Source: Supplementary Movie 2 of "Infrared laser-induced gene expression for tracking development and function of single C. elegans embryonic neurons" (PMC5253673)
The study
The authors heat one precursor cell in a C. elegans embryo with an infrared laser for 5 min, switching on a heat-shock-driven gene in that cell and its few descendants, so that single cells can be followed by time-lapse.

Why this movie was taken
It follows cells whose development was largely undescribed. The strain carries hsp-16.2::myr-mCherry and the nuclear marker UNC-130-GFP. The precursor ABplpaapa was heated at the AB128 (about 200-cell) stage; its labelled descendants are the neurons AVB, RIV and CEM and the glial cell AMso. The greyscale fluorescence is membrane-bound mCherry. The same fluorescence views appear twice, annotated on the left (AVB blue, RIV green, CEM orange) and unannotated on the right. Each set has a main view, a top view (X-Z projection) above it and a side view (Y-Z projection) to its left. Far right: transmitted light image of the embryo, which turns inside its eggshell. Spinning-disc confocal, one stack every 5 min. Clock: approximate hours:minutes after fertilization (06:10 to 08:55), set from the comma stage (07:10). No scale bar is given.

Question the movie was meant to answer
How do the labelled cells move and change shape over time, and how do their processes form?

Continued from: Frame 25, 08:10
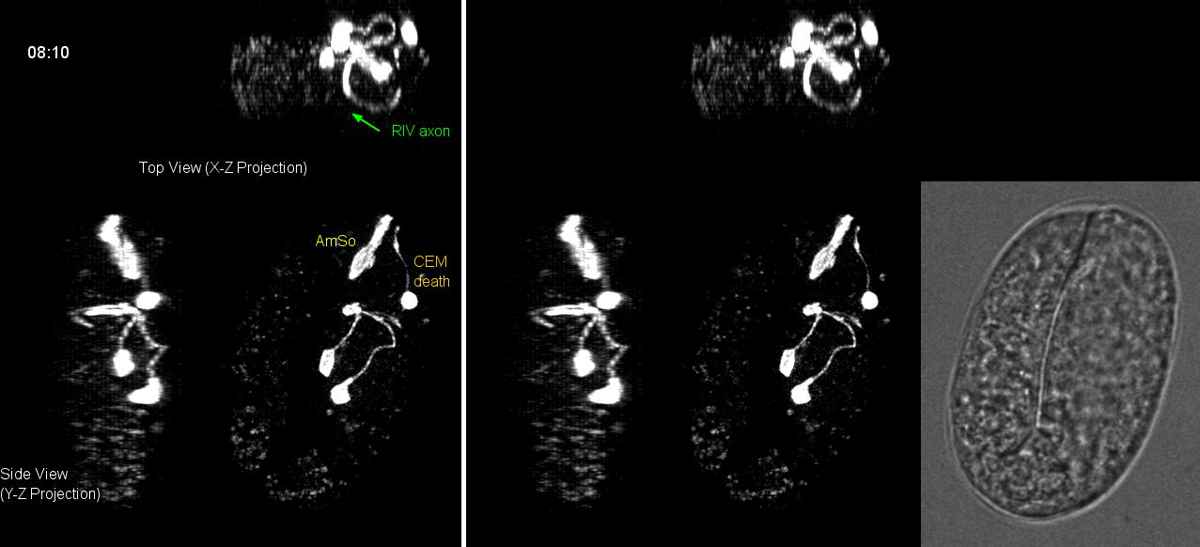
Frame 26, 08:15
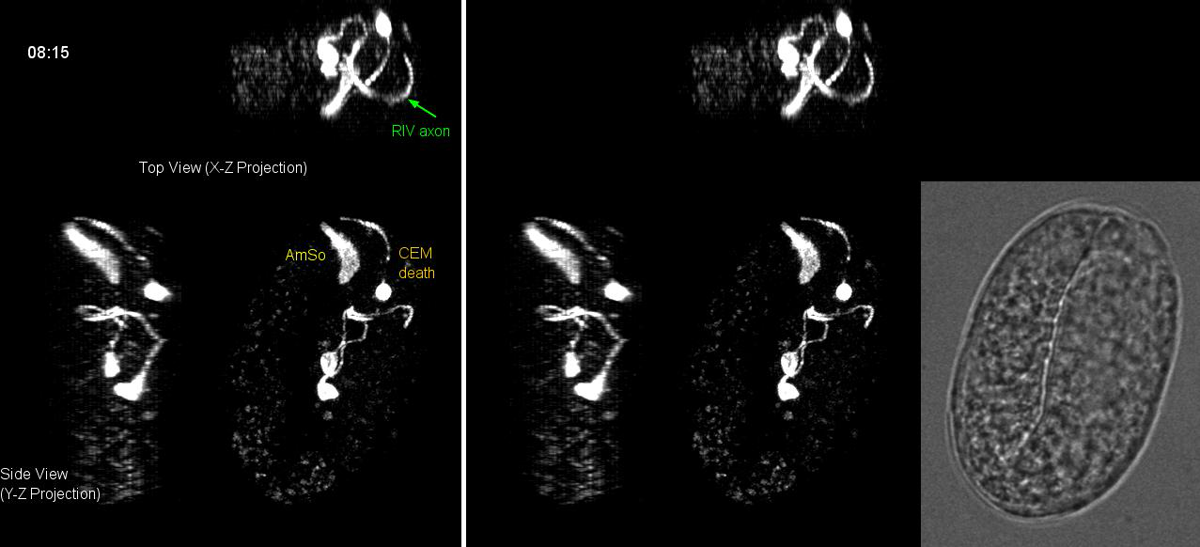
CEM's dendrite now seems to be separating from its dying soma. The faint link seen at 08:10 has given way to a gap beside the smooth, bright ball, and the side view shows the gap too, so this is probably not just foreshortening. The remaining arch still ends near AMso's tip and is beaded, as expected of a degenerating process, perhaps after caspase-driven loss of its cytoskeleton. A link too thin to detect could remain, and no engulfment can be seen.

RIV's arc now reaches further up the far side of the ring in the top view. Its far end bends tailward in the main view, probably the same short tailward piece that the side view showed at 08:10. Either the growth cone is turning out of the ring plane or the head has tilted; another roll, which lines up RIV's and AVB's somata, makes growth hard to measure. AVB keeps its stepped bend through that roll.

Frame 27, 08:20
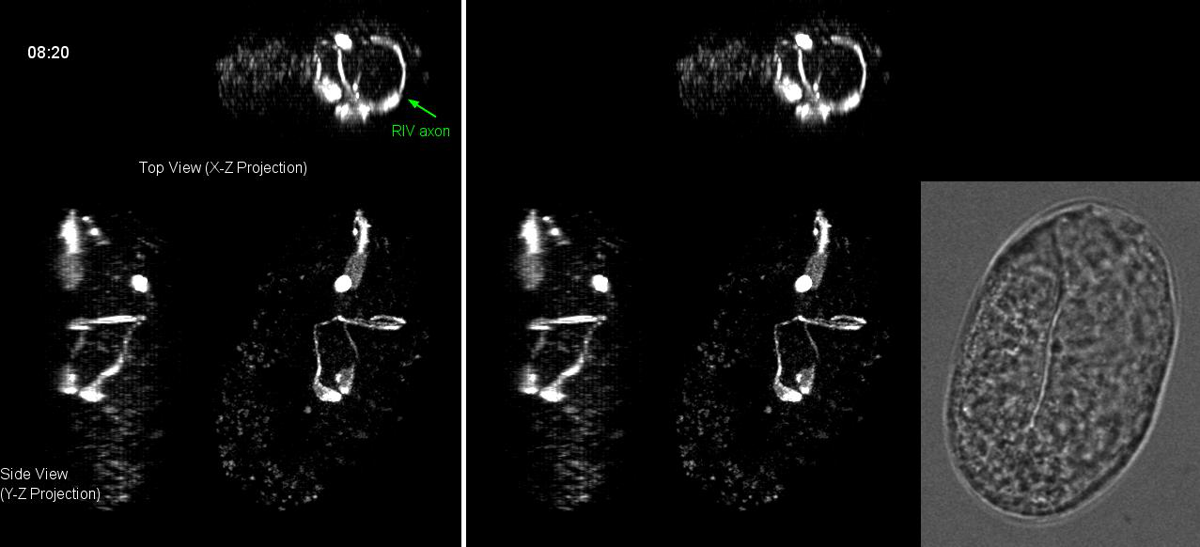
RIV's axon now traces a broad curve around the nerve ring, and the new view shows that its path is nearly flat. The top view gives an open, almost semicircular arc, while the main and side views collapse the ring strands into a narrow band. The tailward bend at 08:15 has gone, so it was probably the tilted far arc rather than a growth cone leaving the ring. The head's turn prevents a reliable measure of tip growth.

RIV's soma has moved tailward relative to both ring and AVB, nearly reaching AVB's level as its neck lengthens. Continued soma displacement may contribute, though tilt could too. AVB's midway corner looks softer in the main view, where the axon seems to bend mainly at the ring, but the side view still shows a bend partway to the soma. The softening is therefore probably a matter of viewpoint, not loss of the corner.

CEM's dendrite is probably fragmenting: the side view, where its reach through depth should show, has only separate spots near AMso's tip. CEM's soma remains a bright ball, still without visible engulfment.

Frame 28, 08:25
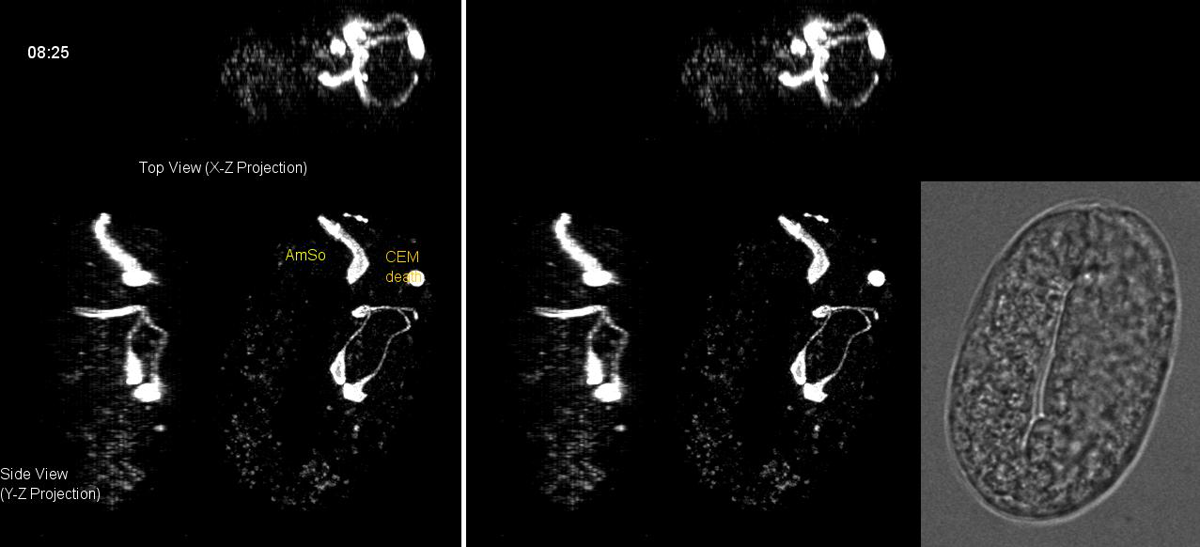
CEM's death has now separated its soma from its dendrite. This roll carries the round, bright soma well away from AMso, and only a short beaded remnant stays near the front of the head, with a wide dark gap between. This strengthens the case for fragmentation, although a strand too faint to detect remains possible. The lasting remnant fits a tip anchored at the sensory end that degenerates in place. No engulfment is visible.

AMso, a close relative, keeps an intact, thick process from soma to nose, so the loss is specific to CEM. AMso looks brighter mainly because it has turned into better view.

RIV's neck runs nearly straight from its tapered soma to the ring, whereas AVB's axon takes a longer path with a sharp shoulder just behind the ring, clear again in the main view. RIV's soma again lies well forward of AVB's, so its apparent drop at 08:20 was mostly tilt. The ring strands still share one level in the side view; the roll hides any tip growth.

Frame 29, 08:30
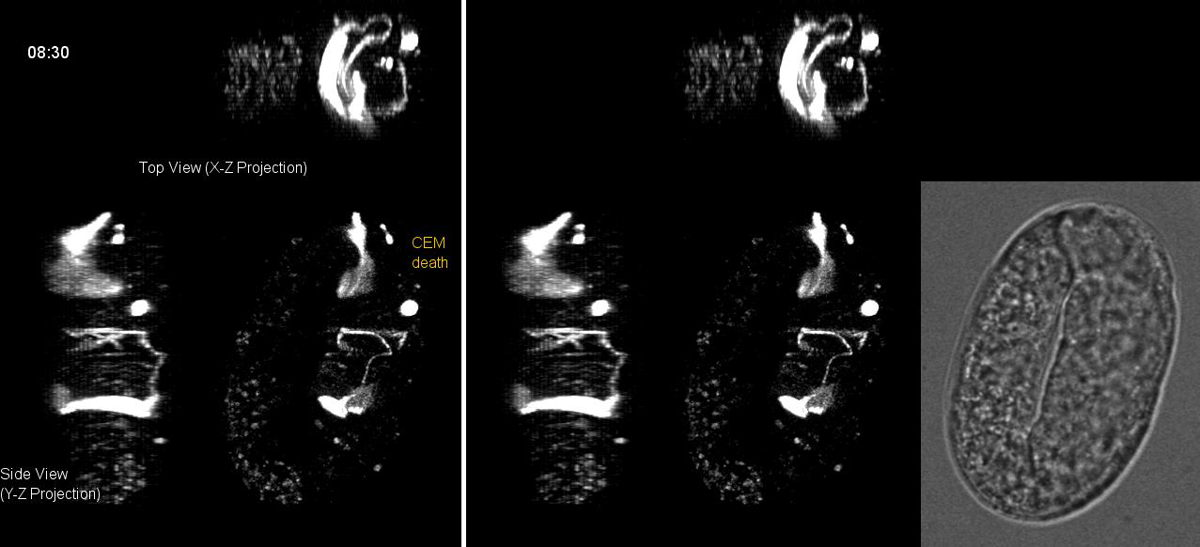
The embryo probably twitches or rolls while this stack is being taken, so most of the apparent reshaping is movement rather than growth. AMso's rear becomes a broad haze through depth, RIV's and AVB's somata stretch into one long bar in the side view, and the top view shows nested arcs. No cell is likely to flatten and broaden this way in five minutes. The crossed strands just behind the ring are probably displaced slices of axon, not new branches, and RIV's missing neck is not evidence of retraction.

CEM's soma stays a compact, bright ball in all three views, still with no link to its dendrite. The dendrite remnant, a row of beads at 08:25, is now mainly two swellings, also separate in the side view; this suggests further fragmentation, though motion could hide pieces. CEM and the ring lie further behind AMso's tip, which might reflect head elongation, but the movement makes that unreliable. AVB's sharp shoulder behind the ring persists.

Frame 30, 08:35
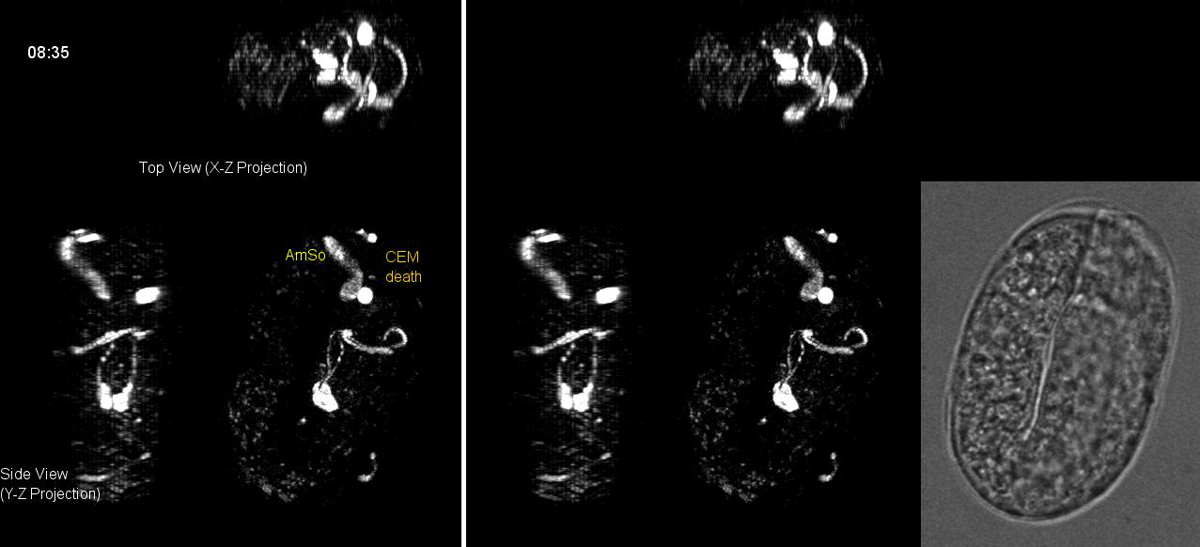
AVB and RIV have both kept intact axons through the last turn: their somata lie side by side, and each sends its own thin, beaded neck forward to the nerve ring. The bar of fused somata, AMso's haze and the crossed strands at 08:30 have gone, supporting movement during that stack rather than reshaping.

The ring axons now run obliquely in the side view, with a curled end in the main view and a broad arc in the top view. This tilt probably exposes the far side of the circular path, as with RIV's earlier hook, so new tip growth is unproven. AVB's shoulder is no longer sharp, so its angle at 08:30 was probably exaggerated by viewpoint or movement.

AMso remains one continuous, bent cell. CEM's round corpse overlaps its rear in the main view but lies apart in depth, so this is not evidence that AMso is engulfing it. The dendrite remnant remains at the nose as a bead and a smaller piece, still detached from the soma.

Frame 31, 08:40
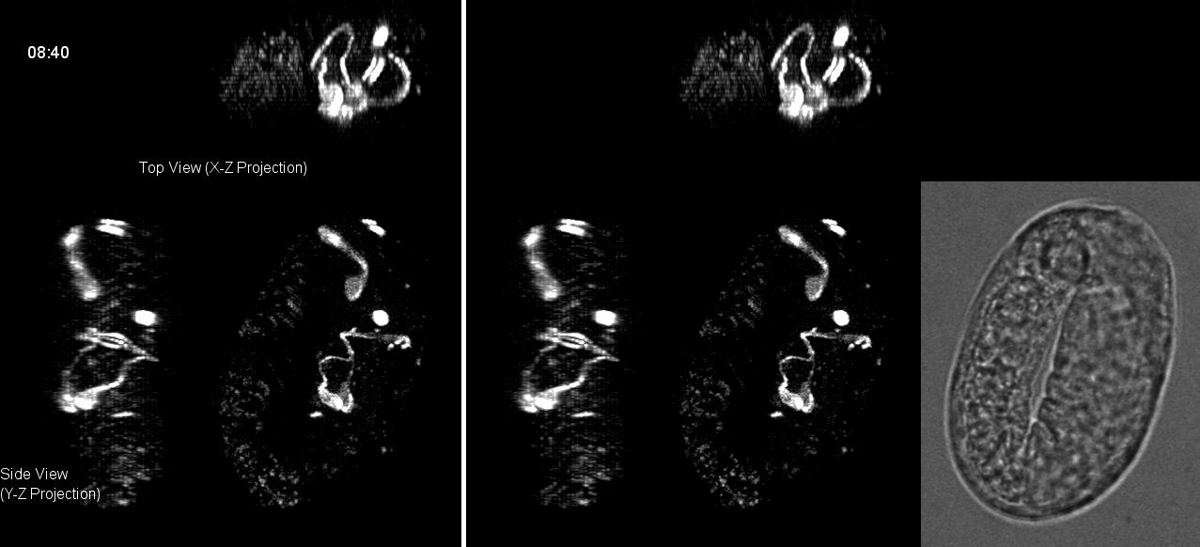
AVB and RIV keep their separate routes into the nerve ring, and another head turn exposes them. One axon, probably AVB's by its earlier shape, steps sharply sideways between soma and ring, while the other runs more directly. The side view confirms that their necks diverge in depth, so their meeting behind the ring in the main view is probably overlap. AVB's shoulder therefore looks real, and its softness at 08:35 was more likely a viewing effect.

The ring axons now separate into thin, parallel strands in the side view, as expected of neighbouring axons in one bundle. The top view still shows broad arcs, while the curled end at 08:35 collapses into a short, irregular end, so tip growth remains unmeasurable.

CEM's round corpse now clears AMso's rear in the main view too, further weakening any link to engulfment by AMso, which keeps a tapered process and distinct soma. CEM's nose remnant appears as two bars spanning depth; rotation or movement could cause this, so regrowth is unlikely.

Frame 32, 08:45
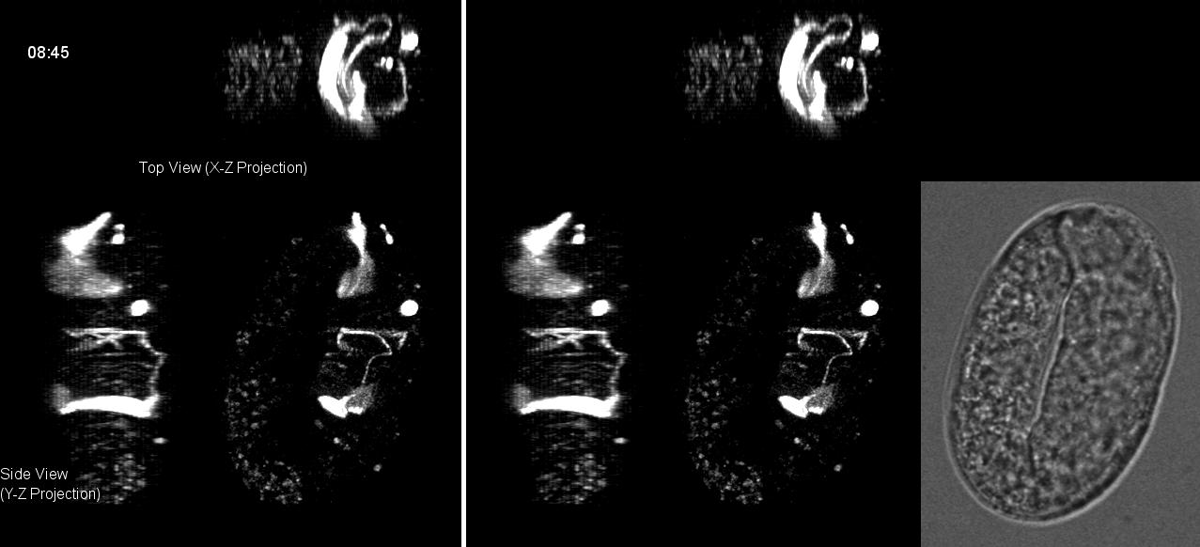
The neurons show nothing new here: the image is the 08:30 view again under a later clock. Every labelled cell, and even the fine texture of the embryo in transmitted light, matches 08:30 exactly, which a living, twitching embryo would not do after 15 minutes.

AMso's haze, the AVB and RIV bar and the crossed ring strands are therefore the same movement during the same stack, not a second roll. They add no independent support for AVB's shoulder, for a steady spacing between ring and somata, or for CEM's corpse lasting to this time. The latest real state of these cells is the one at 08:40.

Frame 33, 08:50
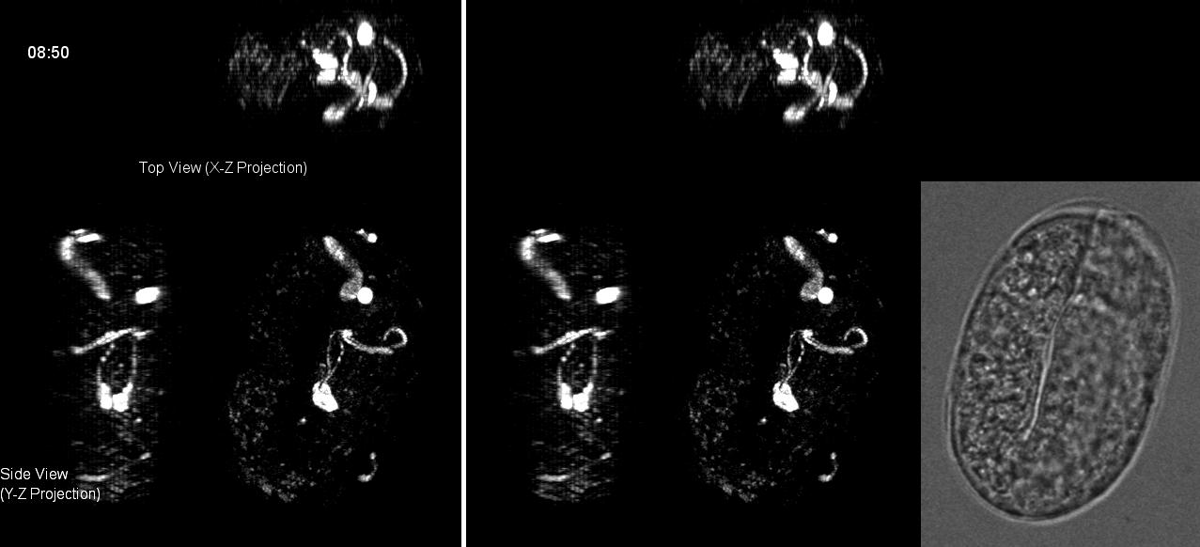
Again no new behaviour of AVB, RIV, AMso or CEM is recorded: this is the 08:35 view repeated exactly, in fluorescence and in transmitted light. The curled ring end has not come back into sight, and the somata have not moved closer to the ring; they are the same cells at the same moment.

The repeat therefore cannot show that the ring arc is stable, that AVB's shoulder flexes, or that CEM's corpse and nose remnant persist to 08:50. The two intact necks and the separate corpse remain sound observations, but for 08:35 only.

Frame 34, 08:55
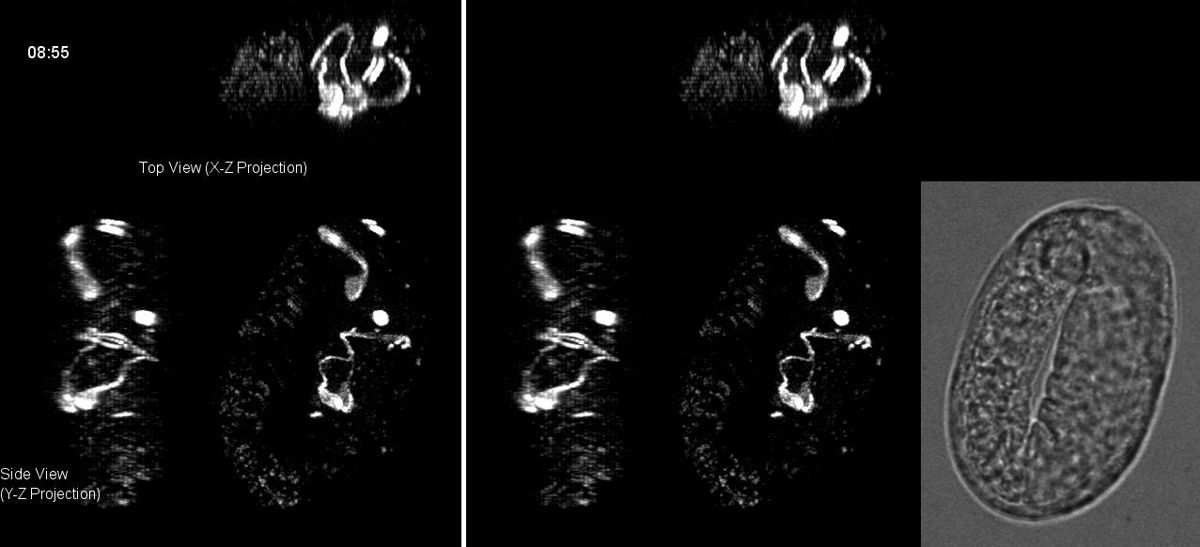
The movie closes on the 08:40 view shown once more, so it carries no observation of these cells at 08:55. The stepped axon, the split ring strands, the paired nose bars and the corpse near the ring match 08:40 exactly because they are that stack, not because the neurons returned to the same arrangement.

The real record thus ends at 08:40. There AVB and RIV still have intact axons joining the ring, AMso is whole, and CEM is a round corpse detached from its dendrite remnant at the nose. Whether RIV's tip grows further, or the corpse is cleared, is not shown.

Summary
Sister lineages from one precursor separate and build processes by different combinations of tip growth and soma movement. At 06:10 the labelled cells form a compact cluster; by 06:35 AVB has left it, moving tailward, with a blunt lobe at its leading end that seems to become its axon tip. From 06:45 this swollen tip stays near the future ring while the soma moves away, and by 07:15 the axon is hooked. RIV first sends out a growing tip, then, from about 07:25, its soma slips tailward and draws out a second segment. By 07:40 its axon curves around the ring. CEM's dendrite lengthens while the front end it shares with AMso edges toward the nose and CEM's soma hardly moves along the body. From about 07:50 repeated turns, probably muscle twitches, make growth hard to measure.

CEM begins to round at 08:05 and is a ball by 08:10; its dendrite appears detached by 08:15 to 08:25, and its corpse and nose remnant persist to 08:40. AMso, AVB and RIV survive to then. The views labelled 08:45, 08:50 and 08:55 repeat 08:30, 08:35 and 08:40 exactly, so the record ends at 08:40. Adhesion and active motility are inferred.

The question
The movie answers partly. It clearly shows AVB separating (06:10 to 06:35), and two ways of making axons: soma movement away from a fairly fixed tip (AVB, 06:45 to 07:15; RIV, 07:25 to 07:40) and tip advance (RIV, 06:45 to 07:15). For CEM's dendrite (07:15 to 07:40) it favours a tip carried forward over a soma backing away, as reported for the first phase of amphid dendrite growth (PMC6400498), although the shift is small and roll contributes. It shows CEM's rounding and separation from its dendrite (08:05 to 08:25). It does not show what generates force or holds the tips, because neighbours and cytoskeleton are unlabelled. After 07:50, rolling and movement, worst at 08:00 and 08:30, prevent reliable measurement of late axon growth, and display contrast is stronger from 08:05, so brightness cannot be compared across that time.

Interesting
1. CEM dies in compartments: the soma rounds, the link near it disappears, and the nose remnant outlasts both changes. Its dendrite and soma may be dismantled separately. I am fairly confident of the order, less so of complete breakage. Test with caspase and phosphatidylserine reporters, labelled neighbours, and *ced-3* and engulfment mutants.

2. AVB and RIV both form a bend between ring and soma segments. The shaft may adhere at the ring while the soma moves. I am moderately confident about the bends, but only guess at adhesion; AVB's apparent angle varies with view. Cut the shaft by laser to test tension, or remove adhesion molecules in single cells.

3. The ring lies about 1.4 to 1.7 times further behind AMso's front tip at 08:30 to 08:40 than at 07:40, and AMso looks longer, while the spacing from ring to AVB's soma shows no lasting gain. The front of the head may elongate most, stretching AMso. Confidence is low to moderate because of tilt. Test with three-dimensional tracking in untwisted embryos, and in elongation-defective and paralysed mutants.

